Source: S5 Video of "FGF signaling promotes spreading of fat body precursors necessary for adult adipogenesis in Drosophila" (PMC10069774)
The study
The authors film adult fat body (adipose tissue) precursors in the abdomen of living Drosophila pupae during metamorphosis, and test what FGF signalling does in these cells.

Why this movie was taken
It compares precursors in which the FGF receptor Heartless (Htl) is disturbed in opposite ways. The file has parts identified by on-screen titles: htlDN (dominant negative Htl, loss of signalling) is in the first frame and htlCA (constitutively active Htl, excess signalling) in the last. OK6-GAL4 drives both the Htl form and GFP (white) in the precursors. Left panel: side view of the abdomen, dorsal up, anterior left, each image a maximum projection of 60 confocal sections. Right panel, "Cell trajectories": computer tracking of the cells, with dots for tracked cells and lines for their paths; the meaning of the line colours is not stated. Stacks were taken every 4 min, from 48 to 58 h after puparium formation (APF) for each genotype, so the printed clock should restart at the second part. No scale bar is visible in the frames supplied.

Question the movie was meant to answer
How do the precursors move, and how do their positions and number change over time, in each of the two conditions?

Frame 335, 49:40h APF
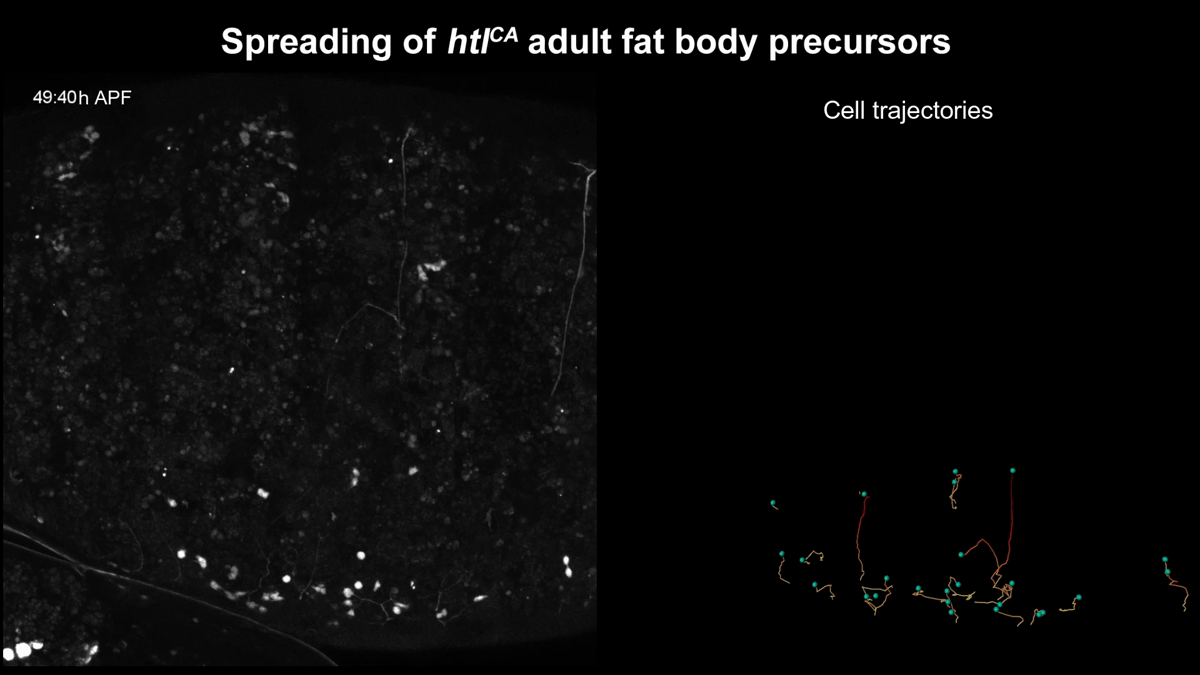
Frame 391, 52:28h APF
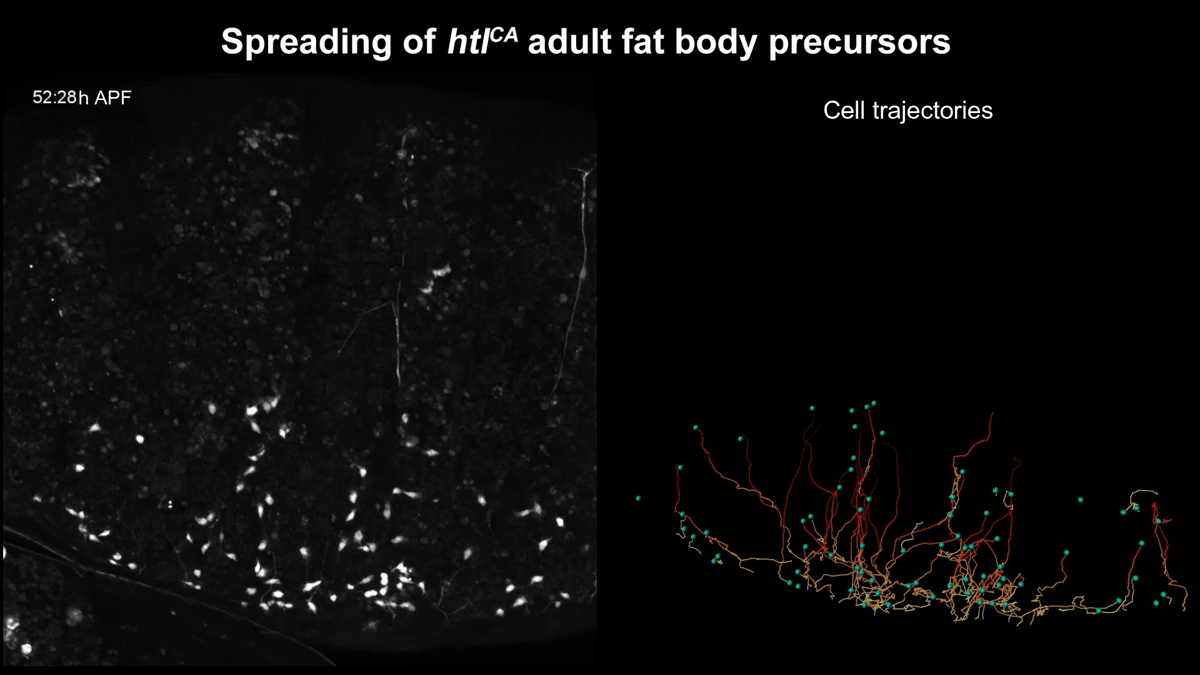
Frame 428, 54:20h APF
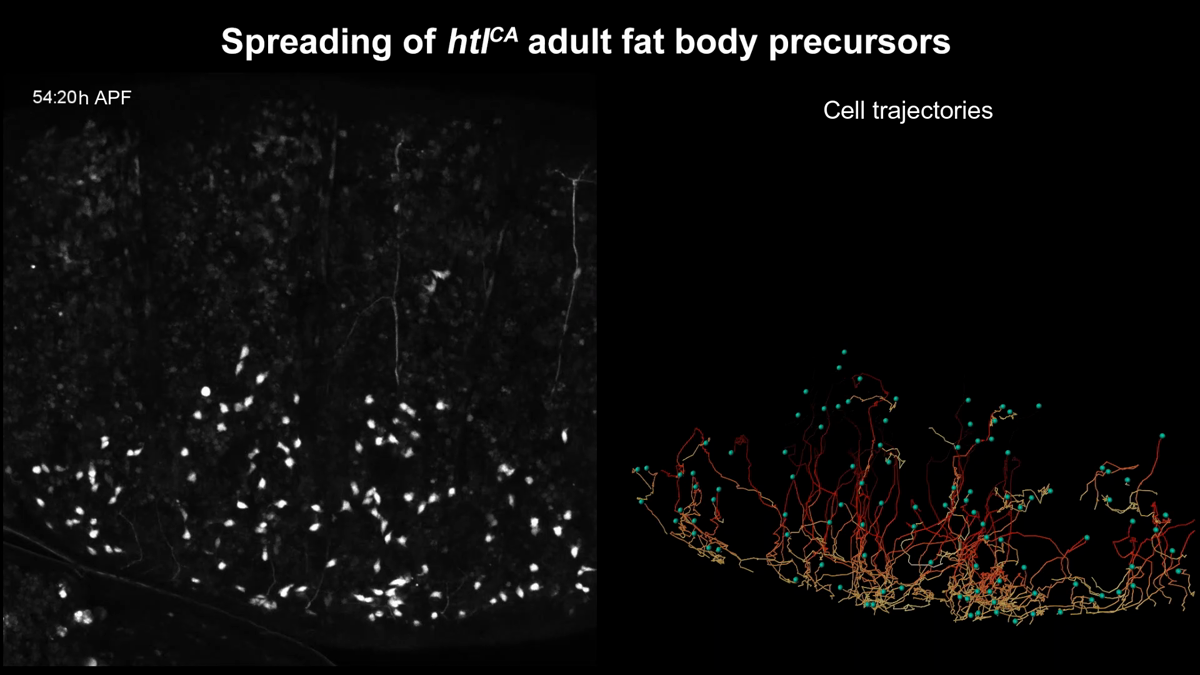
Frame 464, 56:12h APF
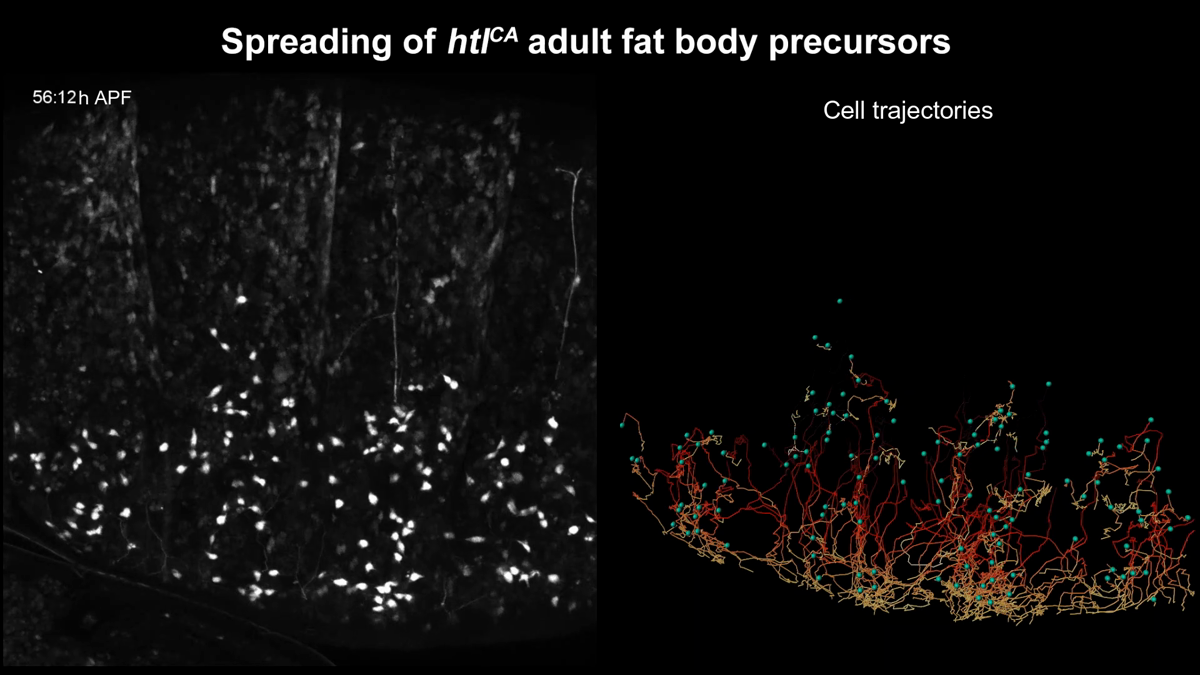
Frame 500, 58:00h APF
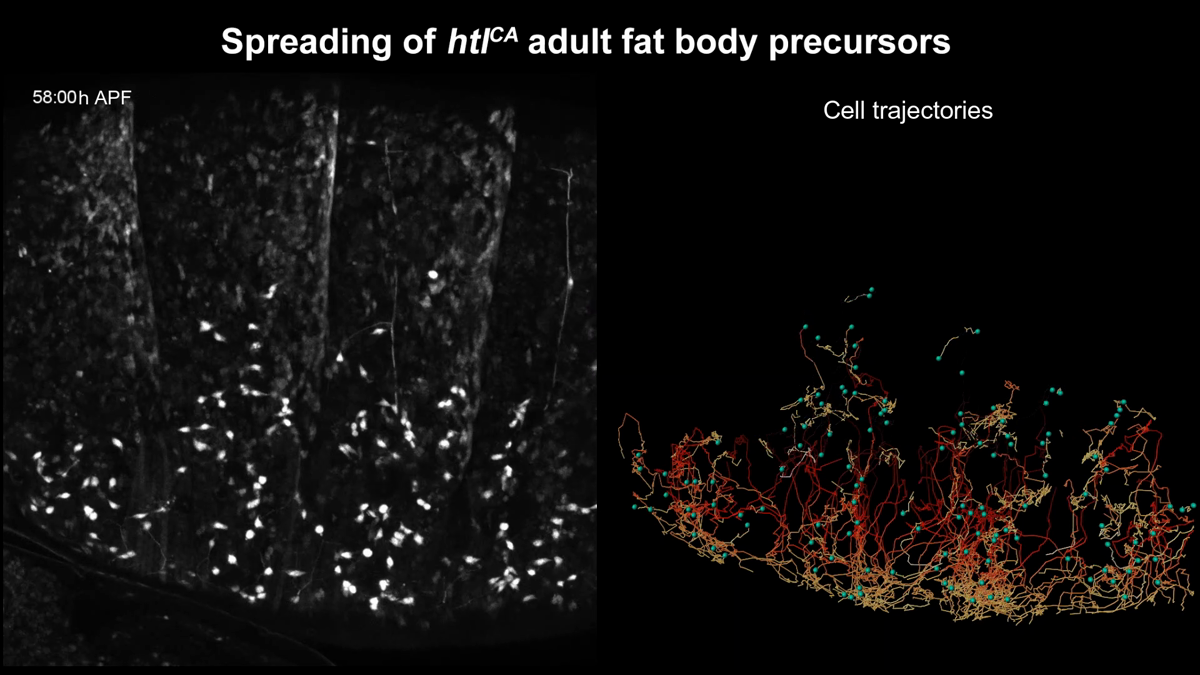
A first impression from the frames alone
A migration window may close as segmental body-wall bands brighten, in both genotypes. Frames: untracked dorsal signal strengthens into segmentally repeated bands from about 54-55 h in both animals. Net htlCA advance fades over the next hours although cells keep crawling, while the htlDN front stands still and its population thins. Inference: a systemic or body-wall change, perhaps falling ecdysteroid or remodelled matrix, may end outward migration at a fixed age whatever the distance covered. A late-starting population would then be permanently short of the back. Only the timing coincides; crowding relief or loss of a density gradient could also stop advance.

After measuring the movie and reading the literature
Fat precursors lose direction as body-wall bands brighten
In the one filmed fly pupa with overactive FGF signalling, future fat cells stopped drifting towards the back at about 54-57 h while still crawling, roughly as bands in the body wall lit up, but neither a causal link nor a permanently closing migration window is supported, because the order of events differs in the second mutant and adult flies of the first kind have normal fat coverage.

During metamorphosis, future fat cells crawl from the belly towards the back of the fly. The first reader proposed that a migration window closes at a fixed age, as dorsal body-wall bands brighten, leaving late starters permanently short.

What the claim needs cannot be tested here: no movie shifts precursor release or hormone, marks the band tissue, or continues past 58 h. There is one animal per condition.

The bands are real in 2 of 2 mutant animals, rising from about 53.3-54.1 h in htlCA and 54.5-55.5 h in htlDN. Loss of advance is real in the htlCA animal: mean dorsal velocity falls from 1.63 px per 4 min at 51 h to -0.13 at 57 h while crawling steps persist. The best step is at 54.6 h, and drift is too small to explain it. Direction is lost, not motility.

Some counts favour an age-linked stop. Two of 3 htlCA strips nearly stall after 54 h. In the wild-type dorsal view, 6 of 6 half-segment strips do not advance between 54.5 and 55.5 h, again with crawling speed kept. Local crowding, as I measured it, does not absorb the htlCA trend.

Other counts oppose it. One of 3 htlCA strips gains 62 px after band onset. Wild-type dorsal strips level off at different ages, several before 54 h, with only weak bands. The htlDN front had mostly stalled before its bands, though its posterior strip advanced until 54 h. Wild-type lateral cells lose most of their mean bias at 38-43 h without bands, although their front keeps advancing, so this is only a partial parallel. Filling of the sheet therefore remains an inference at about 35%; flattening of the Thisbe cue is another.

The strongest evidence against permanent closure is in the source paper: adult htlCA fat coverage does not differ from wild type, and migration ends at about 65 h. Proliferation or cell growth might fill space, so this does not prove continued migration, but the predicted lasting deficit does not appear.

Fig 6 shows the bands in stills and measures direction only at 52-54 h; the later loss of bias is not plotted in the figures I opened. The only related paper opened is the source; searches returned nothing closer. The band tissue is unidentified; dorsal epidermis is inferred from resemblance to ths-GAL4 strips.

Verdict: bands and htlCA loss of direction confirmed, uniform stall not. The closing-window reading is unsupported. A temporary age-linked loss of guidance remains possible, about 25%.

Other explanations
1. Fixed-age systemic or body-wall change ends directed migration. Untested (no timing or hormone shift). FOR: htlCA step at 54.6 h, just after band onset; 2 of 3 htlCA strips nearly stall; 6 of 6 wild-type dorsal strips do not advance from 54.5 to 55.5 h, at constant crawling speed; density does not absorb the htlCA trend. AGAINST: several wild-type dorsal strips had already levelled off by 52-53.5 h and stop ages vary between strips; htlDN stalled mostly before its bands; 1 of 3 htlCA strips advances 62 px; wild-type lateral bias falls 12 h earlier; adult htlCA coverage is normal. About 25% as a temporary age-linked loss of bias, under 5% as permanent closure.

2. Bands as a local barrier or stop signal. FOR: htlCA front slows first. AGAINST: cells far ventral to the bands also lose bias; bright cells sit among the bands. About 5%.

3. Loss or flattening of dorsal Thisbe guidance. Untested here. FOR: ths reporter is broader at 72 h than at 50 h. AGAINST: htlCA cells already have reduced directionality. About 15%.

4. Tracking, drift or display artefact. FOR: tracker adds new spots; htlDN is clipped. AGAINST: htlCA bands brighten against falling ventral background; htlCA drift is small. About 5% as the whole effect.

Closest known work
PMC10069774 (source, opened; the only paper opened). Same: precursors spread dorsally with contact inhibition and guidance, htlCA is slower and less directed, migration ends at about 65 h. What is left as new: the time course of lost dorsal bias after 54 h at constant crawling speed, and its coincidence with the bands.
PMC3863427 (search abstract only). Ecdysone activates hemocyte motility at metamorphosis: hormone-timed, but another cell type and onset rather than end.
PMC4538364 (search abstract only). Ecdysone-linked control of histoblast proliferation and migration in the pupal abdomen; epidermal cells.
PMC6113741 (search abstract only). Pupal fat body cells migrate to wounds; different cells and mode.
None of the returned openings describes an age-limited migration window for adult fat precursors.

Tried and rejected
Bright-cell segmentation for front position was dropped because dorsal body-wall signal entered the percentiles. Per-band onset in wild-type dorsal was unreliable (hinges at the search limit, mixed slopes). The neighbour-asymmetry crowding test failed to explain the htlCA trend. I first called the wild-type lateral slowing much the same as htlCA; withdrawn, because its front keeps advancing. Two scripts failed or printed nothing and were repeated. Linking is frame-to-frame on rendered dots, not the authors' tracks, so 'front' velocities carry selection bias.

